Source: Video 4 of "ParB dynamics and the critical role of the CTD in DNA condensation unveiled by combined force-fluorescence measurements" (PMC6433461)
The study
The authors combine lateral magnetic tweezers with TIRF microscopy, so they can set the force on single DNA molecules while watching purified Bacillus subtilis ParB on them. They study how ParB binds and condenses DNA, and how its free C-terminal domain affects this.

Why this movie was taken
It is a fluorescence recovery after photobleaching (FRAP) test; there are no cells. One ~24 kbp DNA molecule without the specific parS site is anchored to the coverslip and pulled sideways by a 1 µm magnetic bead at about 1 pN, a force that prevents condensation. Green is ParB labelled with Alexa Fluor 488, at 250 nM. The DNA itself is not dyed. Beads can also fluoresce, because extra DNA on them carries ParB, and DNA near the bead may be invisible in TIRF. Stated protocol: 200 frames at low laser power, 100 at high power to bleach, then 1200 at low power, at 9.52 Hz. Single panel; printed clock (apparently min:s) runs 0:0 to 3:19; playback 5X; no scale bar.

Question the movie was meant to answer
What happens to the fluorescence along the DNA after the bleaching pulse, with labelled ParB present?

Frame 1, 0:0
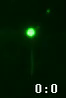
ParB is a dimeric protein that in *Bacillus subtilis* helps organise and segregate the chromosome. It recognises parS but also binds DNA of any sequence, and earlier work places much of this non-specific binding in its C-terminal domain, which also holds the dimer together. Contacts between bound ParB dimers can bridge distant DNA segments and condense the molecule when tension is low. Here the single DNA has no parS, so whatever ParB decorates it is bound non-specifically, and about 1 pN of pull should keep bridges from gathering it in.

The experiment asks whether bound ParB stays put or trades places with protein in solution. If it exchanges, unbleached ParB from the 250 nM pool should relight the DNA after bleaching; if it is locked in place, the DNA should stay dark.

At this starting point, ParB coats an extended DNA, seen as a faint, nearly straight and fairly continuous line with no compact cluster along it, as expected for an uncondensed molecule. The line fades before it reaches the intensely labelled bead, probably because the DNA there rises out of the TIRF field rather than because it lacks ParB. The bead's own signal fits ParB on its extra DNA. The small separate spot is unidentified.

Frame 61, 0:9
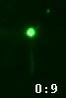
ParB on the DNA looks close to a steady state during this low-power baseline. Over nine seconds the DNA keeps its faint, continuous coat of ParB, which dims by at most about a tenth, hard to tell by eye from flicker. The bead holds its distance from the anchored end and no bright cluster forms along the DNA, so ParB is not measurably condensing the molecule. This fits about 1 pN being enough to keep bridges between ParB dimers from pulling DNA in.

A nearly constant signal does not reveal whether individual ParB dimers stay put. Stable binding and balanced binding and release would look the same, and bleaching by the weak laser could be partly hidden by replacement from solution. Separating these possibilities needs the strong bleaching pulse, which has not visibly begun.

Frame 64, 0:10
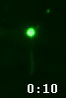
ParB on the DNA has not visibly changed over this one second: the faint coat still runs from the anchored end toward the bead with the same strength, and the molecule remains extended with no cluster forming. The balance between protein and DNA that held through the first nine seconds therefore continues, and about 1 pN still appears to prevent condensation.

One more second adds little about exchange, because individual dimers could be coming and going within this constant coat without altering its total. By the stated protocol, 200 low-power frames at 9.52 Hz last about 21 seconds, so this moment should fall near the middle of the baseline, and the unchanged signal agrees with that. It serves as the reference level against which any loss and return of ParB fluorescence can be judged.

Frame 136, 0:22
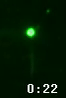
ParB still coats the DNA continuously from the anchored end toward the bead through these further twelve seconds. The bead keeps its distance from the anchor and no cluster appears, so the DNA shows no detectable condensation, as expected if 1 pN pulls ParB bridges apart or stops them forming.

The coat has dimmed slightly, by roughly 15% since the start of the recording. The separate spot dims by a similar fraction, while the haze around the DNA does not, so slow bleaching of retained dyes by the weak laser is a more likely cause than net release of ParB from the DNA. If so, replacement from solution is not quite keeping up even with this gentle bleaching, although compression of so faint a line makes the size of the loss uncertain.

The bleaching pulse has not visibly begun, but at the stated rate the 200 baseline frames take about 21 seconds, so it is due.

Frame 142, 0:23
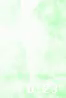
The strong laser is now driving the Alexa 488 dyes on ParB through rapid excitation cycles, so the bleaching pulse has begun. Each cycle carries a small chance of irreversibly destroying a dye, which should darken ParB without necessarily removing it from the DNA. Fluorescence from bound and nearby free ParB, plus scattered light, nearly saturates the camera. A paler band runs through the bead along the DNA's axis, but it also continues on the bead's far side and past the anchored end, where this DNA does not reach. It is therefore at least partly glare and cannot be read as the ParB coat or used to judge whether the DNA is extended.

The glow has already eased slightly since the pulse started, which may be early bleaching, though saturation makes this uncertain. ParB can keep exchanging during the pulse. TIRF excites mainly a thin layer at the coverslip, so most ParB in the deeper solution should escape bleaching and remain available for replacement.

The pulse began between 0:22 and 0:23, close to the 21 seconds expected from the stated protocol.

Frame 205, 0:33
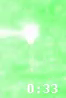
The strong laser is destroying the dyes on ParB faster than unbleached protein can replace them, so the ParB coat on the DNA loses much of its fluorescence. The glare falls most steeply in the first three seconds or so, then slowly. By about 0:24 to 0:25 it has dropped far enough for the coat to show as a thin line running away from the bead, and that line then weakens over the following seconds until only broken traces stand out by 0:33. The coat's own loss in the first moments is hidden by saturation. Dimming need not mean that ParB has left, because bleached dimers on the DNA are invisible.

The background dims too, probably because ParB stuck to the coverslip bleaches; free ParB should diffuse back into the thin TIRF layer within milliseconds. The remaining haze, still well above baseline, fits continued strong illumination of replenished free ParB, plus scatter. The bead stays saturated and does not visibly shift, so the DNA probably remains extended.

About ten seconds in, the pulse should be near its end. Exchange can be judged only once low power returns.

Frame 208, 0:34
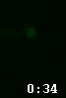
The bleaching pulse has ended, and ParB on the DNA is now dark: with the laser back at low power, the coat visible during the baseline cannot be made out. Most of the sudden drop from the glare reflects weaker excitation. The fair comparison is with the low-power baseline, and against that the DNA has lost essentially all its visible signal. Bleached ParB dimers probably still occupy it, since destroying a dye need not release the protein, but darkness alone cannot distinguish this from unbinding.

The haze around the DNA has also fallen to less than half its pre-pulse level, so labelled ParB near or on the coverslip was bleached as well. The bead is much dimmer too; its residual glow could come from surviving dyes, newly bound ParB or the bead itself. It has not visibly shifted, so condensation during the pulse is unlikely.

The roughly 11-second pulse matches 100 frames at 9.52 Hz. Labelled ParB arriving during it was probably bleached too, so this is effectively time zero: a returning line should mainly report fresh ParB binding from solution.

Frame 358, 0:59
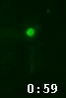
Fresh ParB is binding the DNA from solution, so the darkened coat is returning. Traces stand out by about 0:40 to 0:42, six to eight seconds after the pulse, and by 0:59 a faint line again runs from the anchored end most of the way toward the bead, at about half its pre-pulse brightness. The stretch nearer the anchor becomes visible first and the fainter stretch toward the bead by about 0:56. That stretch was dimmer before the pulse too, so it would cross the limit of visibility later; by 0:59 the whole length has regained a similar fraction. No bright front advances, which favours ParB landing all along the molecule over sliding in from the ends.

Because the coat was nearly steady before the pulse, its return most simply means that bleached dimers leave and labelled ones replace them; reversible dye darkening could contribute. The bead brightens throughout, consistent with exchange on its extra DNA.

The background climbs back to its pre-pulse level by about 0:58, too slowly for free diffusion into the TIRF layer alone. It probably reflects exchange of surface-stuck ParB or refilling of a larger bleached volume, so the DNA's early recovery may understate the true release rate. The bead stays put and no cluster forms: ParB rebinds without condensing the DNA.

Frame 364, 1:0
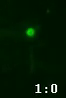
ParB on the DNA shows no measurable further recovery over this one second, about 26 seconds after the pulse. The refilled coat stays faint but holds its place along the same axis, from the anchored end most of the way to the bead, and its small variations are only flicker. That persistence supports fresh ParB being bound along the DNA rather than passing noise.

One second without visible gain fits the recovery so far, which has built up over many seconds, but it cannot show whether exchange has finished or is still replacing the last bleached dimers. A later comparison with the pre-pulse coat is needed to tell whether a fraction of ParB stays locked on the DNA. The bead has not moved and no cluster forms, so the newly bound ParB is still not condensing the molecule at about 1 pN.

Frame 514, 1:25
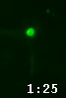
ParB on the DNA approaches a new steady state, about 51 seconds after the pulse. The refilled coat persists from the anchored end most of the way to the bead. It changes little until about 1:15, then gains modestly, by roughly a quarter, and keeps that gain to 1:25, when it stands at about two thirds of its pre-pulse brightness. The step looks abrupt partly because video compression updates so faint a line in jumps, so the real gain is probably gradual. Most of the visible return still came in the first 25 seconds or so, which suggests that much of the non-specifically bound ParB is replaced within tens of seconds. The haze around the DNA is already back at its pre-pulse level, so a lasting shortage of labelled ParB nearby is not an obvious reason for the missing third; a minority of bleached dimers that leave slowly is one possibility.

The bead also keeps brightening, so ParB on its extra DNA is still exchanging; its dense DNA could slow this by letting released dimers rebind. The small separate spot recovers further, and a fainter neighbour appears beside it at about 1:16, perhaps ParB sticking to the coverslip. The bead holds its position and no cluster forms, so ParB turnover still proceeds without detectable condensation.

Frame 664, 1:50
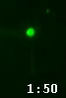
ParB continues to occupy the DNA, now about 76 seconds after the pulse, but its coat is not perfectly level. The line holds its strength until about 1:41, with a brighter stretch nearer the anchored end that lasts from about 1:28 to 1:46, then dims by roughly a third and is still weak at 1:50. This dip lasts longer than frame-to-frame flicker. It could be some net release of ParB, the DNA moving slightly higher in the TIRF field, or uneven video compression of a very faint line, and one dip cannot separate these. No sustained gain occurs over the 25 seconds, so the visible refilling of the DNA still belongs mostly to the first half-minute and a little after.

The bead behaves differently: its signal keeps climbing slowly, so ParB on its extra DNA is still exchanging well after the visible coat on the single molecule has levelled. The bead does not move and the brighter stretch does not become compact, so ParB remains bound without detectable condensation. The small spot's faint neighbour does not grow, which gives no support to continuing ParB accumulation there.

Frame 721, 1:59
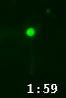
ParB on the DNA regains its post-bleach level, about 85 seconds after the pulse. The coat that was weak at 1:50 is clearer from about 1:56 and at 1:58 to 1:59 is again traceable from the anchored end most of the way to the bead, at a strength like that before the dip. The dip was therefore a reversible fluctuation lasting some ten to fifteen seconds, without lasting release of ParB. The return only restores the earlier level, so it is not evidence of renewed recovery. Individual dimers probably keep binding and leaving, but once most exchangeable dimers carry intact dyes, further turnover swaps one labelled ParB for another and no longer changes the signal.

The bead still brightens slightly, so exchange on its extra DNA is not finished, and its position is fixed. The slight brightening at the anchored end at 1:59 is too weak and brief to count as a cluster. ParB therefore still occupies the DNA without detectable condensation at about 1 pN.

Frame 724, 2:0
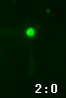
ParB on the DNA does not visibly change over this one second, about 86 seconds after the pulse. Its faint coat still runs from the anchored end most of the way to the bead, as expected if binding and release remain balanced. So short an interval adds nothing about the exchange rate or about a possible slowly exchanging fraction.

The slight brightening at the anchored end is still present at 2:0, so it is less brief than I suggested at 1:59, but it does not grow or become compact. The DNA lies closest to the coverslip there, so ParB may simply be excited more strongly by the TIRF field, or a little protein may be stuck to the surface beside the anchor. The bead has not moved toward the anchor, so a ParB-bridged cluster shortening the DNA remains unsupported.

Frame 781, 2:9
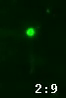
ParB on the DNA stays at its post-bleach level, now about 95 seconds after the pulse. Its coat holds the same axis from the anchored end toward the bead; it looks patchier at 2:09, but it was nearly continuous at 2:06, so the gaps are within flicker and do not show net release. With most of the visible exchange on the DNA already complete, ongoing binding and release should leave this signal level.

The brightening at the anchored end fades by about 2:05 and is faintly back at 2:09, without growing or becoming compact. That argues against a stable ParB cluster or a firmly stuck patch there; small fluctuations in bound ParB or in DNA height within the TIRF field, or simply noise, could explain it. The bead keeps its position while creeping up slightly in brightness, so slow exchange on its extra DNA probably continues, and ParB still shows no detectable condensation at about 1 pN. The small spot's neighbour is weaker, again giving no sign of ParB building up there.

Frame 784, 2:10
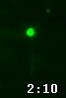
ParB on the DNA does not visibly change over this one second, about 96 seconds after the pulse. Its faint coat keeps the same axis from the anchored end toward the bead, and the patches along it differ only within flicker, as expected if labelled dimers keep replacing one another at a steady level. So short an interval adds nothing about the exchange rate or a possible slowly exchanging fraction.

Near the anchor, the weak brightening is still present but looks drawn out along the DNA rather than compact, which again gives no support to a ParB-bridged cluster forming there. The bead has not moved toward the anchor and its signal is level, so the DNA remains extended at about 1 pN with ParB bound.

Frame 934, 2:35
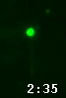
ParB on the DNA fluctuates around its post-bleach level, about two minutes after the pulse. Between about 2:17 and 2:24 its coat is at its clearest since the bleach, continuous from the anchored end toward the bead and at roughly three quarters of its pre-pulse brightness. It then fades to about half by 2:35. Because the gain does not last, it is not evidence of continued recovery, and because a similar dip around 1:50 reversed, the fading is not yet evidence of net release or of slow bleaching by the weak laser. The rise does show that the DNA can carry more visible ParB than its average late level; small changes in occupancy or in DNA height within the TIRF field could produce both swings.

The weak brightening at the anchored end keeps returning at the same place, which makes pure noise less likely than I allowed at 2:09. DNA held closest to the coverslip, where TIRF excitation is strongest, is a probable cause, though a little surface-stuck ParB remains possible. The bead keeps its position and its slow brightening levels off by about 2:20, still below its pre-pulse signal, so ParB on its extra DNA has reached a plateau too. ParB still shows no detectable condensation at about 1 pN.

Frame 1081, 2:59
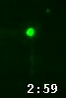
ParB on the DNA is still at its post-bleach steady state, about 145 seconds after the pulse. The coat that looked weak at 2:35 is a clear line again by 2:39, fades through the 2:40s, and is visible once more at 2:55 to 2:59, so the dip was flicker and not net release. A progressive loss to the weak laser is also unsupported: over more than two minutes of low-power light, either few dyes are destroyed or binding of fresh ParB from solution makes up for them. The plateau cannot separate these; the evidence for exchange remains the earlier return from darkness.

ParB near the anchor brightens only weakly, sometimes drawn out along the DNA and sometimes barely visible, which fits uneven TIRF excitation or fluctuating occupancy better than a growing cluster. The bead keeps its place and brightness, so ParB remains bound without detectable condensation at about 1 pN.

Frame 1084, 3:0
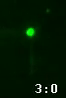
ParB on the DNA does not visibly change over this one second, about 146 seconds after the pulse. Its faint coat keeps the same axis from the anchored end toward the bead. The stretch that stands out most has shifted slightly and the line can be followed a little nearer the bead, but these differences are within flicker and do not show ParB sliding or newly binding there. A level signal is what continued one-for-one replacement of labelled dimers would give, though so short an interval cannot test it or reveal a small, slowly exchanging fraction.

The weak brightening near the anchor is still diffuse, and the bead has not moved toward it or changed in brightness. The DNA therefore remains extended at about 1 pN, with ParB bound but not detectably condensing it.

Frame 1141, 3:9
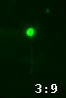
ParB on the DNA remains at its post-bleach steady state, about 155 seconds after the pulse. Its faint coat stays traceable throughout these nine seconds, from the anchored end most of the way to the bead, with no sustained gain or loss. The stretch that stood out at 3:0 has blended into the rest of the line by about 3:3, which supports reading it as flicker and not as a lasting patch of bound or bridged ParB.

Near the anchor, the weak brightening is clearest around 3:3 and thin again at 3:09, so ParB is still not building up there. The bead holds its position and brightness, leaving the DNA extended at about 1 pN. Labelled dimers probably keep replacing one another, but the level signal cannot show this directly or exclude a small fraction of bleached ParB that stays bound.

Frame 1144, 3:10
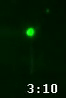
ParB on the DNA does not visibly change over this one second, about 156 seconds after the pulse. Its faint coat keeps the same axis from the anchored end most of the way to the bead, looking slightly smoother between the middle of the molecule and the anchor. That difference is within flicker, so it does not show new binding or ParB spreading along the DNA. A level signal is still what balanced binding and release would give, but one second cannot test the exchange rate or reveal a small fraction of bleached dimers that stay bound.

The stretch beside the anchor remains thin and diffuse, with no compact ParB cluster, and the bead has neither moved toward the anchor nor changed in brightness. The DNA therefore stays extended at about 1 pN, with ParB bound but not detectably condensing it.

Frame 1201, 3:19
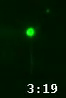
ParB on the DNA ends the recording at its post-bleach plateau, about 165 seconds after the pulse. Its coat thins around 3:16 and is clearer again along the middle of the molecule by 3:18 to 3:19, so this is flicker, without clear net binding or release. The bead stays in place at a level brightness and no cluster forms, so the DNA remains extended at about 1 pN.

The movie's answer is that the darkened DNA regains a labelled ParB coat, mostly within the first half-minute, then holds it, with fluctuations, at roughly 60% of its pre-pulse brightness. The simplest explanation is that non-specifically bound dimers exchange with the 250 nM pool while the total bound stays roughly constant. Exchange therefore does not require condensation. The visible recovery is incomplete even though the surrounding haze returned to its earlier level; slowly leaving bleached dimers, continued weak bleaching or slightly weaker detection could explain the gap. Without a control lacking free ParB, reversible dye darkening could still contribute, and slow refilling of the bleached surroundings could have shaped the early rate.

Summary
ParB dimers bind DNA without parS non-specifically, and about 1 pN of pull resists the ParB bridges that would condense it. From 0:0 to 0:22, labelled ParB kept a faint coat along the extended molecule, dimming by only about 15%, which does not show whether individual dimers stayed or exchanged. From about 0:23 to 0:33, strong light destroyed dyes on ParB, and at 0:34, back at low power, the coat could not be made out. Bleached dimers may still have been bound. Traces of labelled ParB returned by about 0:40, and by 0:59 a coat at about half its earlier brightness again ran most of the way to the bead. It gained a little more by 1:16 to 1:25, then held to 3:19 at roughly 60% on average: dips around 1:50 and 2:35 and a rise around 2:20 all reversed. The simplest reading is that bleached dimers left and labelled dimers from solution replaced them. The bead kept its distance from the anchor to within about 1% and no cluster formed, so ParB rebound without detectable condensation. Bead position is the stronger evidence, since condensation at lower force can proceed uniformly, without clusters (PMC5831119).

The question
The fluorescence along the DNA returns after bleaching, so the movie answers the qualitative question clearly. The key comparison is at low power: the coat at 0:0 to 0:22, its absence at 0:34, traces by 0:40 and a line by 0:59, still present at 3:19. Frames during the pulse, such as 0:33, cannot be compared directly because the excitation is stronger. How fast and how completely ParB exchanges is answered only roughly. Half the plateau is reached about 12 to 20 seconds after the pulse and most of it by 25 seconds, but the plateau stays near 60% of the earlier brightness, in a compressed, uncalibrated display. Exchange with solution is the likely cause, and a companion recording, in which buffer flow strips most ParB from the DNA within tens of seconds, shows that it can leave on this timescale. Reversible dye darkening is not excluded.

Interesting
1. ParB recovers incompletely on the DNA (about 60%), the separate spot (about 60%) and the bead (about three quarters, its centre being saturated before the pulse). The surrounding haze returned fully by about 0:58, so a lasting local shortage of labelled ParB is unlikely. Slowly leaving dimers could explain it, but a similar shortfall on all three might also mean weaker detection after the pulse. I am fairly sure of the shortfall, unsure of the cause. Chasing with unlabelled ParB, with unsaturated imaging and a DNA-free bead, would test this.

2. ParB on the bead keeps refilling until about 2:20, whereas the DNA is near its plateau by about 1:16. Released dimers may rebind within the bead's dense DNA. Along the single molecule no front was visible and all parts regained a similar fraction by about 1:05, suggesting direct landing from solution over long-range sliding from the ends. Confidence is moderate. Bleaching only a short segment, at several ParB concentrations, would separate landing, sliding and concentration-dependent release.

3. The recovered coat fluctuates: brighter stretches last up to about 20 seconds, and the whole line dips and recovers by about a third. Small, transient ParB assemblies could form at 1 pN without shortening the DNA, but video compression, noise and height changes in the TIRF field are at least as likely; confidence is low. Uncompressed images, brighter labelling, bead tracking and a bridging-deficient mutant would help.

